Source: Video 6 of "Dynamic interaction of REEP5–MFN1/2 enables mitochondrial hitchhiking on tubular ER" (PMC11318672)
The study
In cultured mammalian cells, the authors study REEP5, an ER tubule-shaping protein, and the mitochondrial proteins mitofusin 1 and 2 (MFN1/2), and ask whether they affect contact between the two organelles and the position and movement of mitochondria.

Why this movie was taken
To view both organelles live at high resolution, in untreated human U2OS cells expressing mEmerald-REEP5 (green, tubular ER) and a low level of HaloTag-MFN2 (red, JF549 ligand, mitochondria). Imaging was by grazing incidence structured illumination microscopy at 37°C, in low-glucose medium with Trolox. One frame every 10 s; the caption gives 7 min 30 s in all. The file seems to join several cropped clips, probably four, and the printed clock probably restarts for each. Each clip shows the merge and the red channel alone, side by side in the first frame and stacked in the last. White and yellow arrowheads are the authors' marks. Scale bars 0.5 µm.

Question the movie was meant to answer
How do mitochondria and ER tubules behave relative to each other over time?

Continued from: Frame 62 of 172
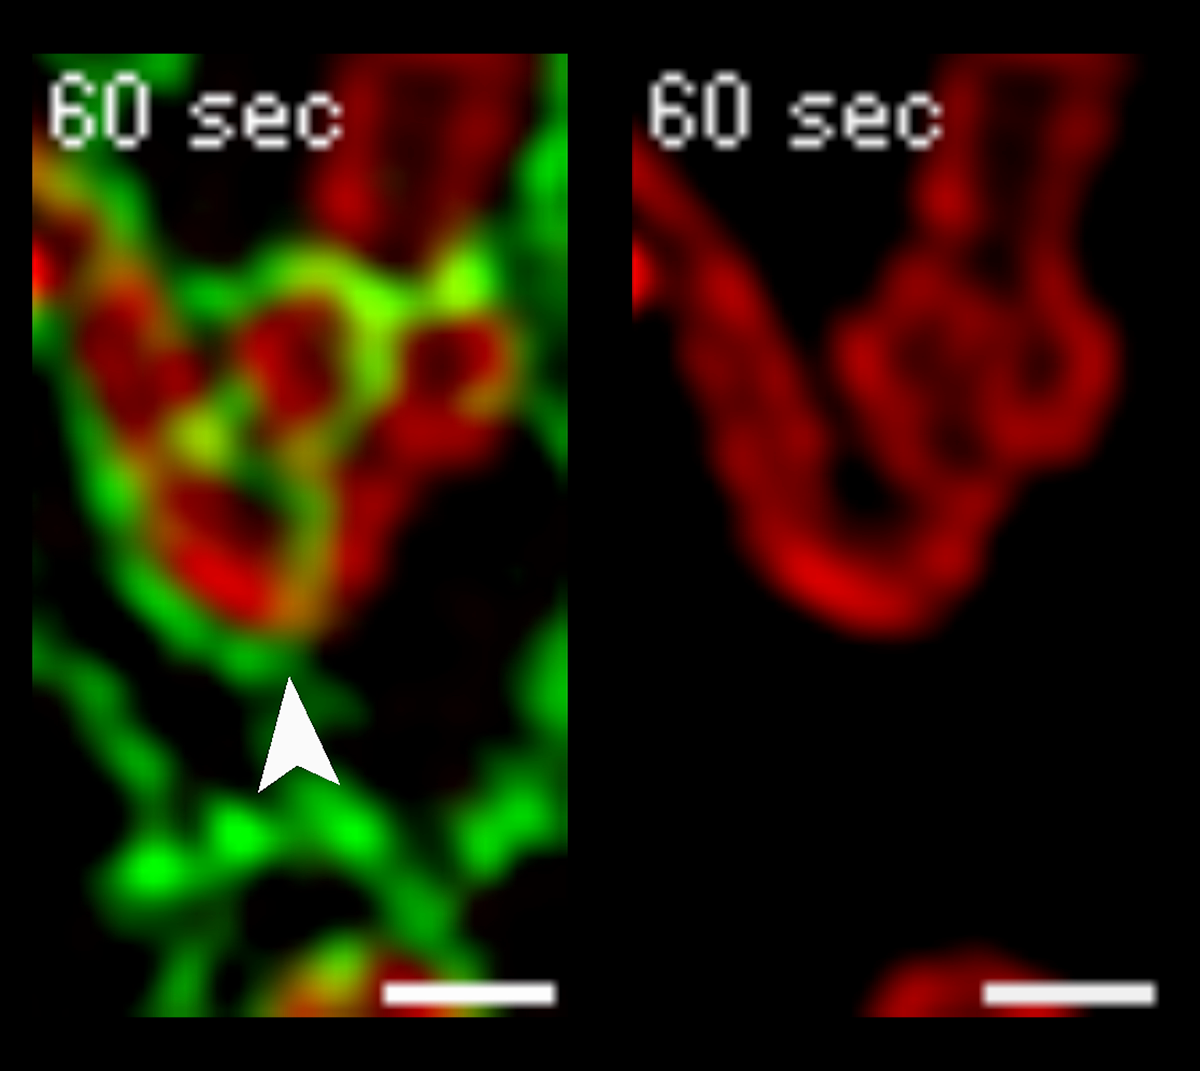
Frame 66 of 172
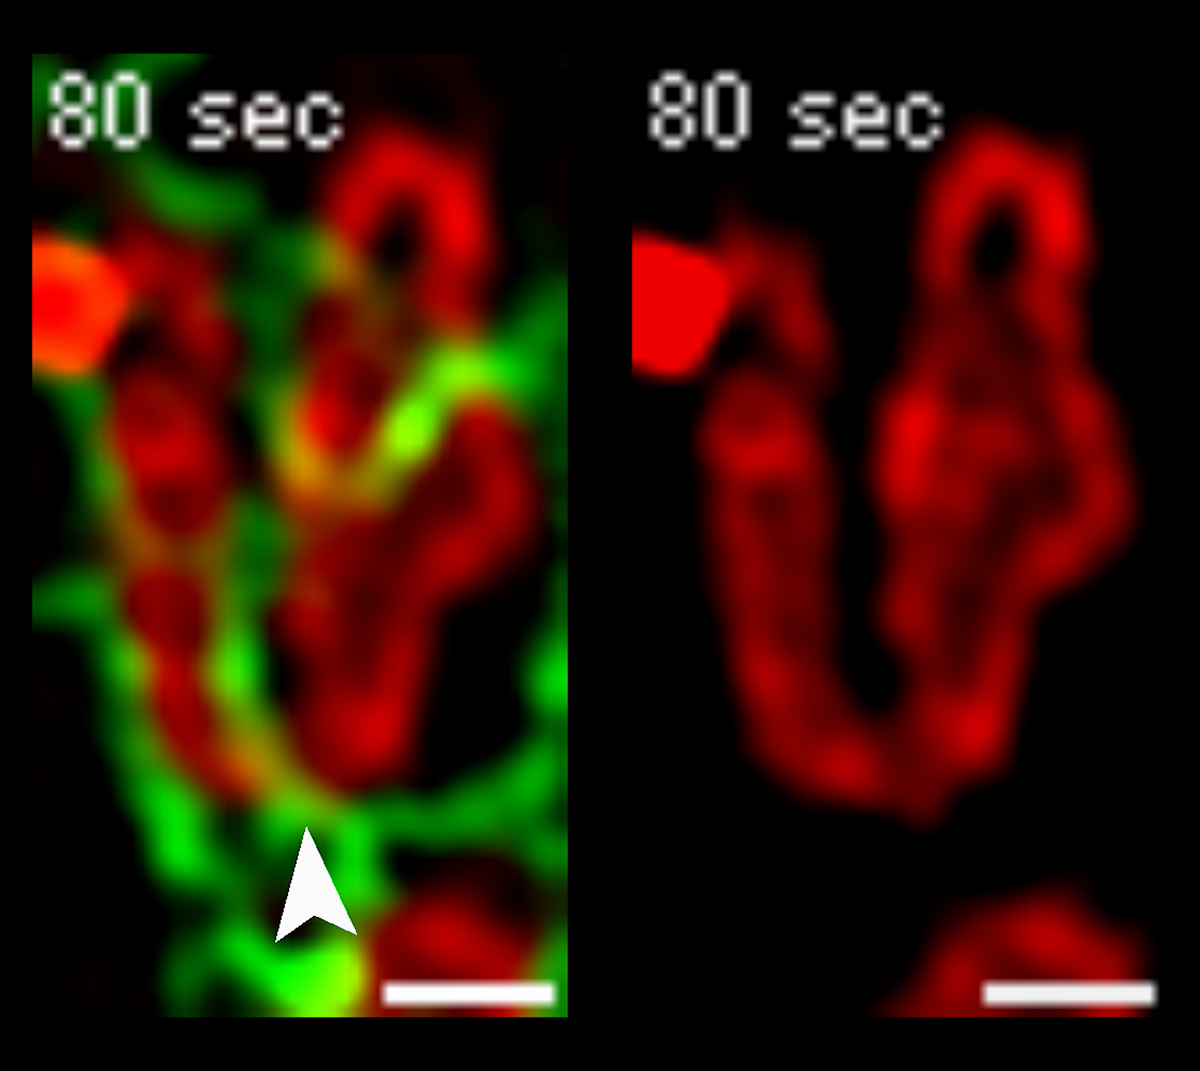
The mitochondrial bend crosses the last of the gap and reaches the ER junction, so the long link has shortened almost to nothing. The apex gains only about 0.15 µm by 70 s, as REEP5 signal thickens just ahead of it, then nearly 0.4 µm by 80 s, when the thickened ER has opened into separate tubules. The U narrows into a hairpin with a small MFN2 point where it meets ER, suggesting a local pull there, although motors could shape it the same way.

The rounded far end of what is probably the same mitochondrion follows by about 0.2 µm, so the organelle is translating as well as bending. Meanwhile the mitochondrion across the gap edges closer, which argues against simple drift, and a short ER strand now spans the remaining 0.3 µm or so. Their MFN2 outlines remain separate: ER joins their surroundings, but no fusion is visible. The close approach favours ER-guided movement without revealing which organelle supplies the force.

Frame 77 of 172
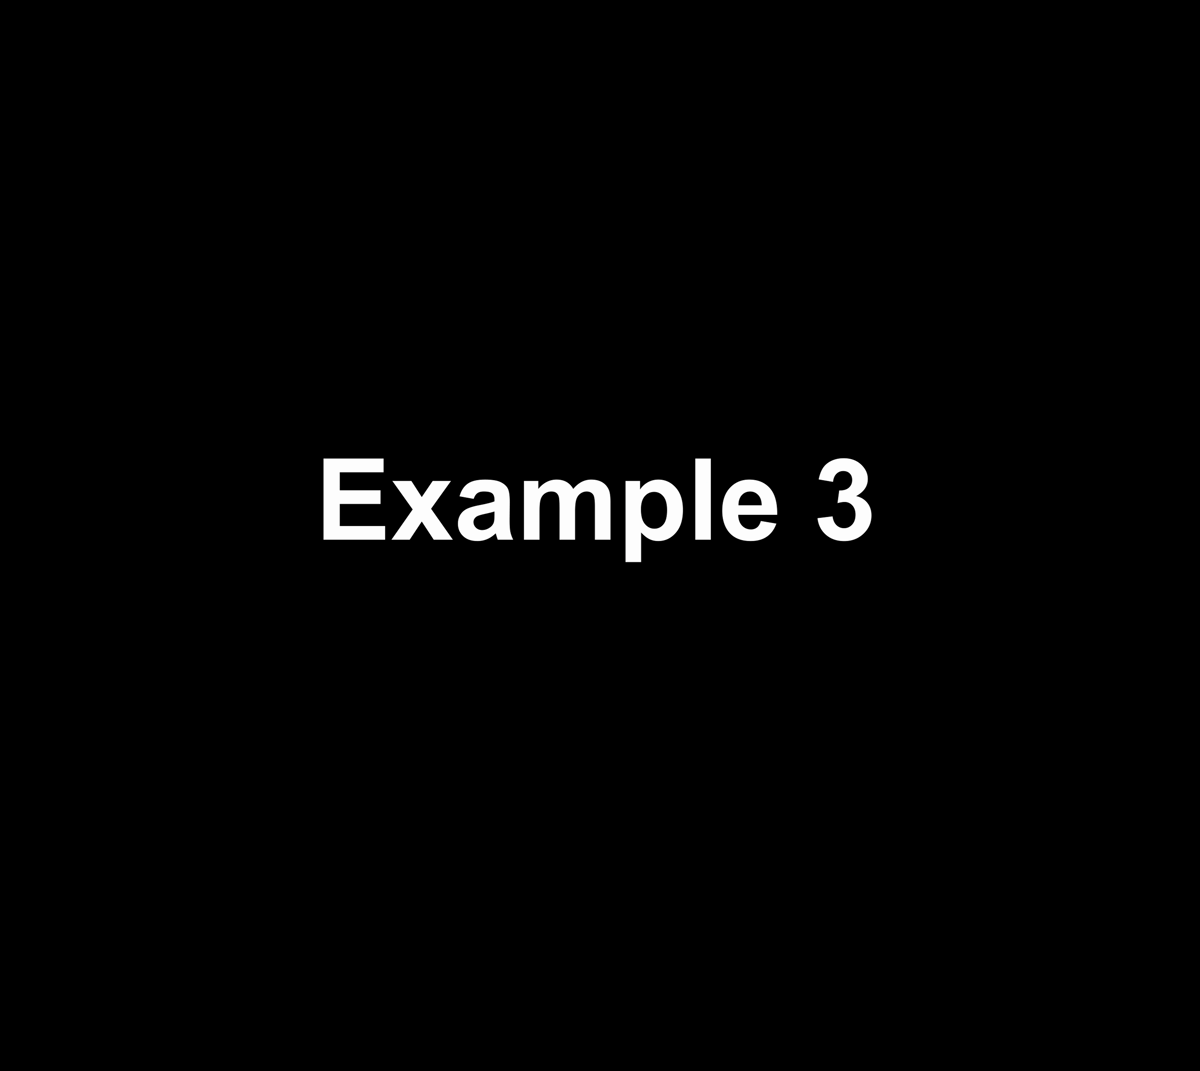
The mitochondrion keeps moving past the former ER junction without slowing. By 90 s the hairpin's apex has gained almost another 0.4 µm, the same as in the interval before, and sharpened into a V tipped by a MFN2 spot, consistent with force focused there. The MFN2-bright body moves about 0.4 µm the same way and now sits on one arm's end, as if dragged along, while the far rounded end follows by only about 0.1 µm. An ER strand crossing the other arm barely moves, which argues against drift.

REEP5 now marks ER crossing one arm just behind the apex as well as beside it. The tip may have passed under or over ER that led it at 80 s, so contact persists without one ER tubule necessarily staying in front. The neighbouring mitochondrion lies within about 0.15 µm, still separate in MFN2.

This example ends supporting close, remodelling coupling, with the force source unresolved. A third clip follows.

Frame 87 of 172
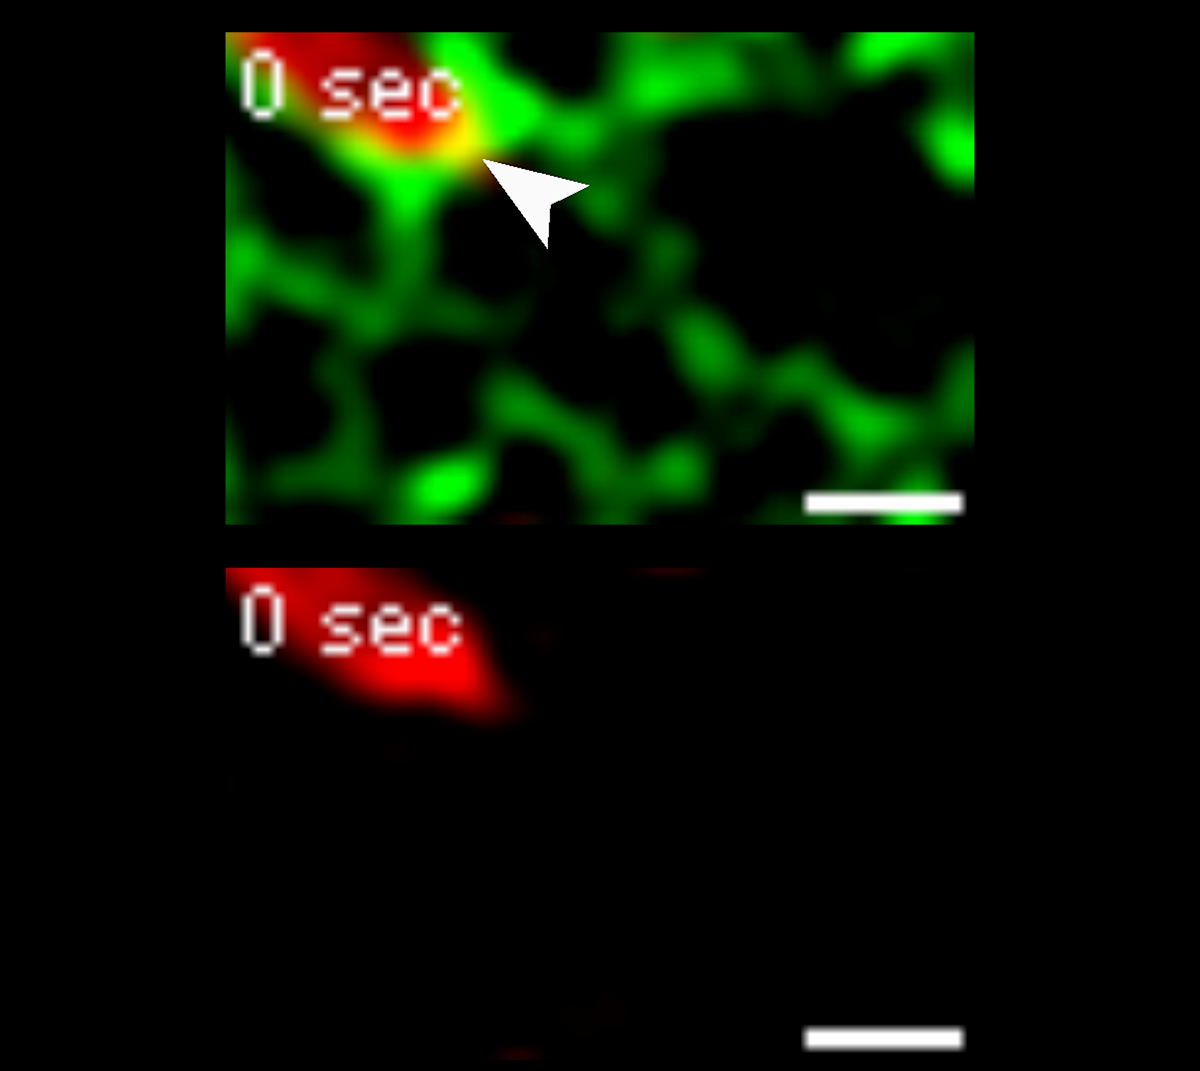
In a third region, starting again from its own time zero, a single mitochondrion points a tapered end into an ER mesh that contains no other clear MFN2 signal. The taper suggests an end drawn out by a pull or already moving, but one time point cannot show that. MFN2 is brighter toward this end and no dim interior is resolved, so enrichment there cannot be told from a tip lying closer to the coverslip.

REEP5-labelled ER lines both flanks and overlaps MFN2 just behind the tip, at the arrowhead. From one flank a tubule runs about 0.4 µm to a junction; from the other, a beaded, perhaps discontinuous tubule leads away past the tip. These give the mitochondrion two possible ER routes, and the next frames can test whether its tip follows either, carries its contact along, or crosses the mesh independently.

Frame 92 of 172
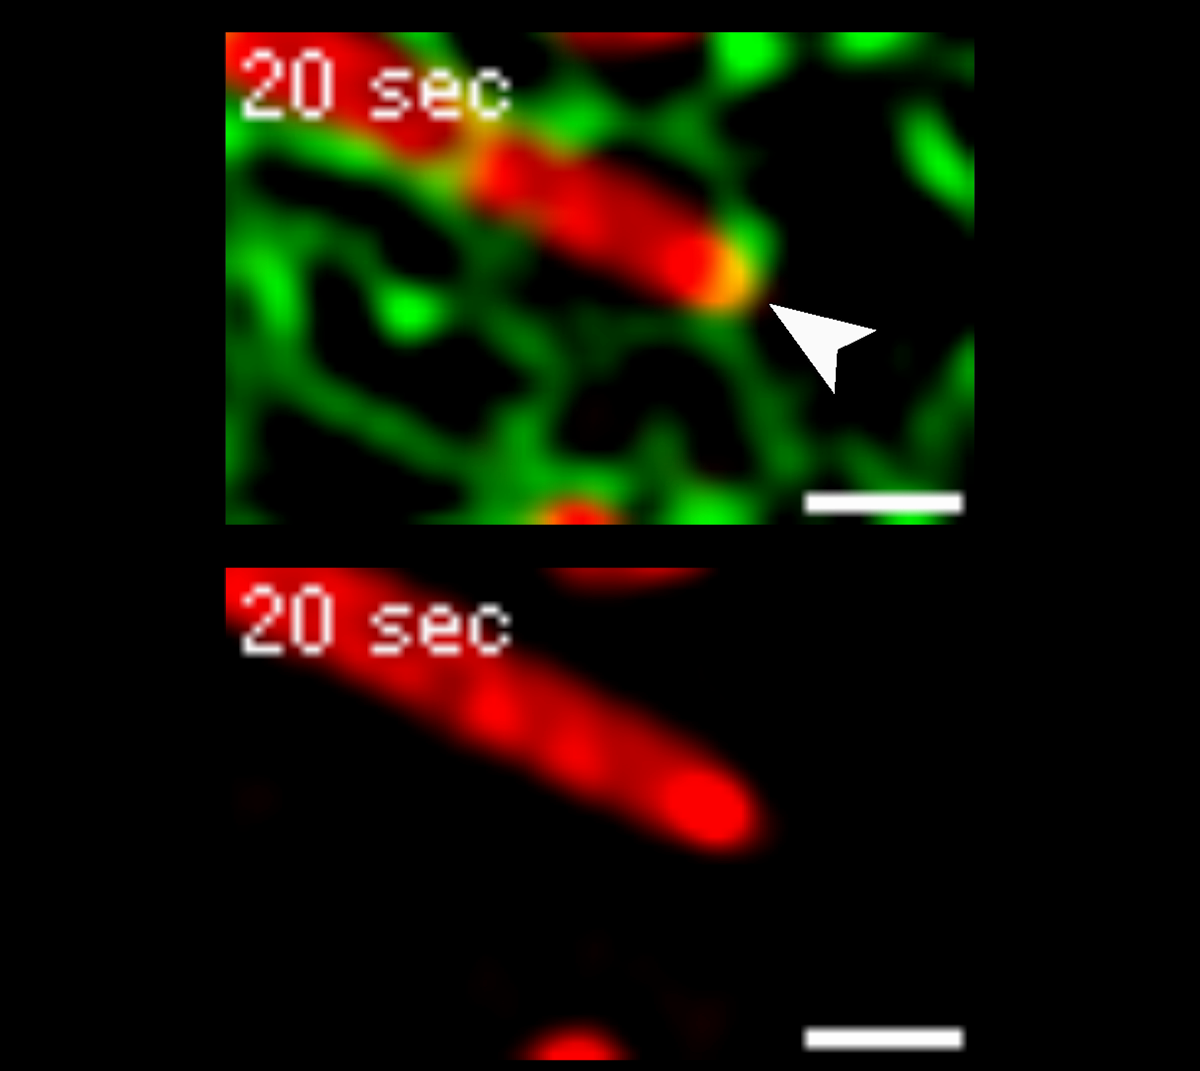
The mitochondrion launches into the mesh, and ER is at its tip before and after the run. The tip creeps only about 0.1 µm by 10 s, rounding into an MFN2-bright knob overlapped by ER, then advances roughly 0.8 µm by 20 s. That averages at least 0.08 µm/s, compatible with motor pull along a microtubule. Its rear lies outside the view, so sliding cannot be told from stretching.

At 10 s a REEP5-labelled tubule ran obliquely across the path ahead. By 20 s ER caps the tip, with strands leading off on both sides, so the tip may have met and bowed that tubule, or carried its original contact forward. ER also crosses the mitochondrion about 1 µm behind, near where the tip began, suggesting that some ER stayed put while the mitochondrion slid past. ER crossings mark division sites in other work, but MFN2 stays continuous here.

Another MFN2-labelled body enters from across the mesh, also bordered by ER.

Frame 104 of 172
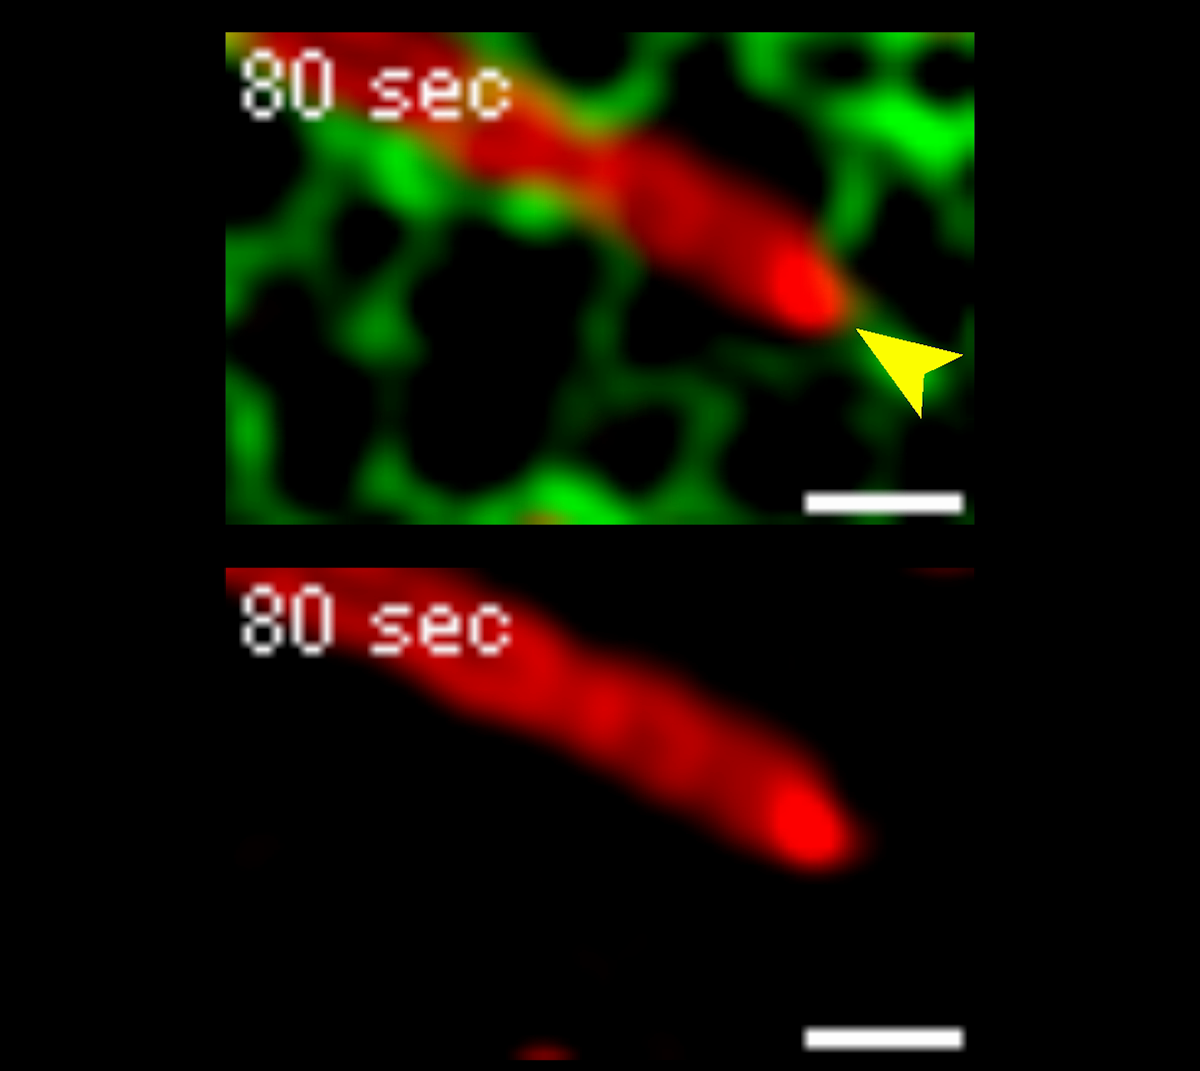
The mitochondrion explores the mesh by extending, bending, retracting and re-extending, while its tip keeps meeting ER. The tip gains about 0.15 then 0.4 µm by 40 s, with REEP5 overlapping an MFN2-bright knob beyond a narrowed neck. By 50 s the end has folded sideways nearly 0.9 µm, with total length roughly conserved, so this is a swing, probably driven by motors or a local ER pull. The end now touches a bright ER patch, while other ER borders the bend.

By 60 s the organelle straightens and is about 0.4 µm shorter. Retraction is likeliest, but fission at the dim neck is possible; the separate MFN2 body then visible resembles one seen there at 20 s. Fainter MFN2 marks at past and future tip positions are probably temporal-processing carryover.

The tip re-extends about 0.25 µm by 70 s and then holds. REEP5 overlap at the tip declines step by step from 60 s, and by 80 s only a faint strand remains at its edge, so this contact may be loosening even as the last extension is made. The authors' arrowhead turns yellow here, perhaps for that reason.

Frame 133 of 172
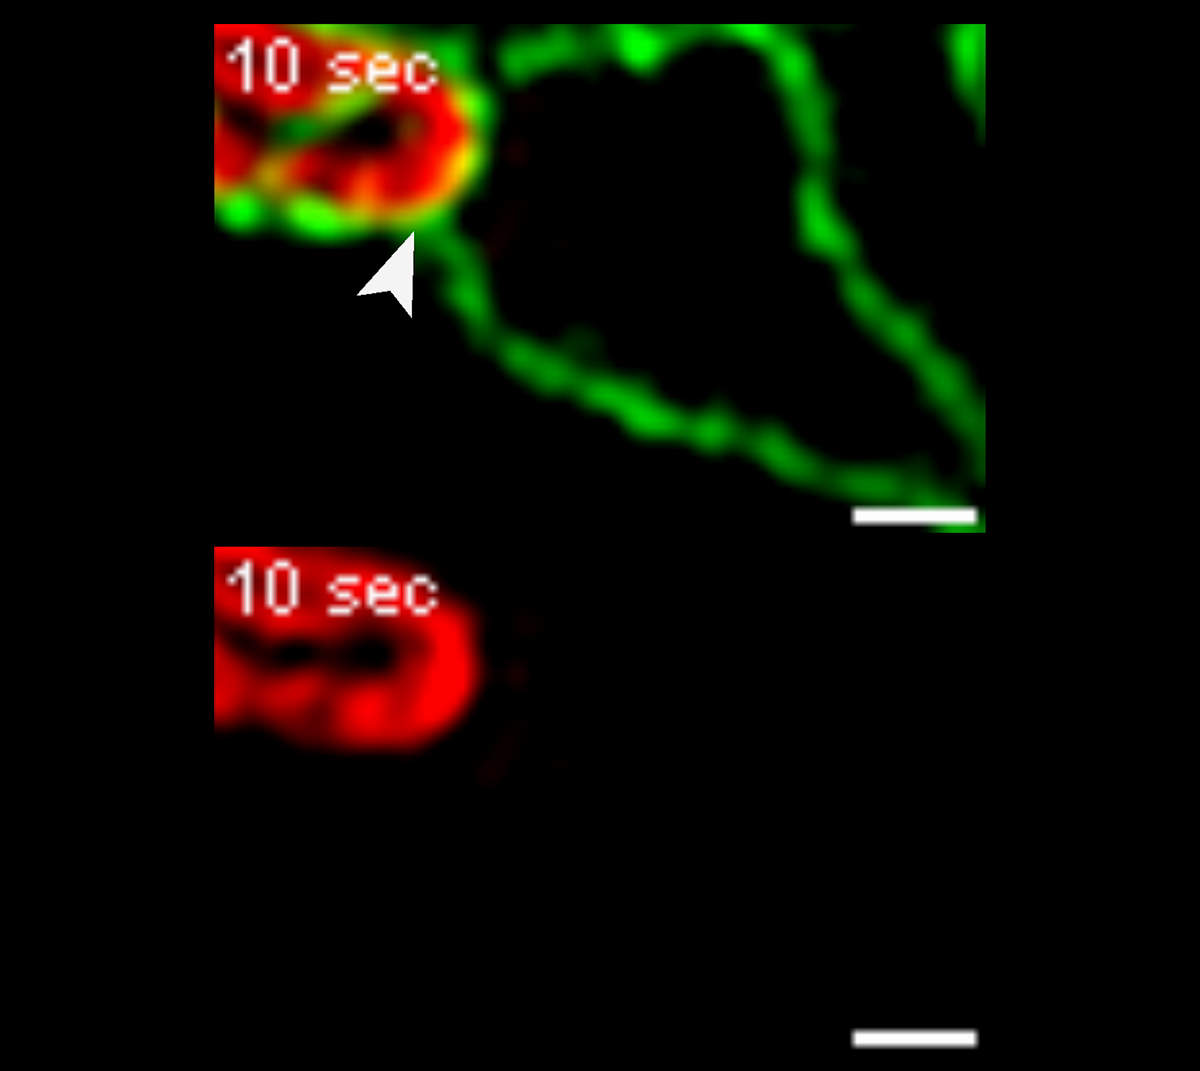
The mitochondrion in the third region slips back and then stalls as ER at its tip becomes sparse, the counterpart to its earlier ER-associated advances. By 90 s the tip has retracted about 0.2 µm; it stays there at 100 s and recovers only part by 110 s. Weak REEP5 overlap remains at 90–100 s but is almost gone by 110 s, while ER still crosses the narrowed neck behind. The mesh keeps remodelling, so the stall is not a general arrest. Tip contact may support extension, though motor disengagement could explain both.

A fourth region begins with a mitochondrion moving fast into a nearly ER-free space. Between 0 and 10 s its rounded end advances almost 0.8 µm, and the point where a long, beaded ER tubule joins it advances about as far, so contact and mitochondrion move together. The ER lying just ahead at 0 s becomes a cap around the front, while the tubule's far part, about 2.5 µm of free span, stays nearly in place. That fits an attachment carried along, or ER being pushed and zipped onto the mitochondrion. MFN2 bounds a dark slot with ER in part of it, suggesting a folded or looped organelle, although ER above or below could look similar.

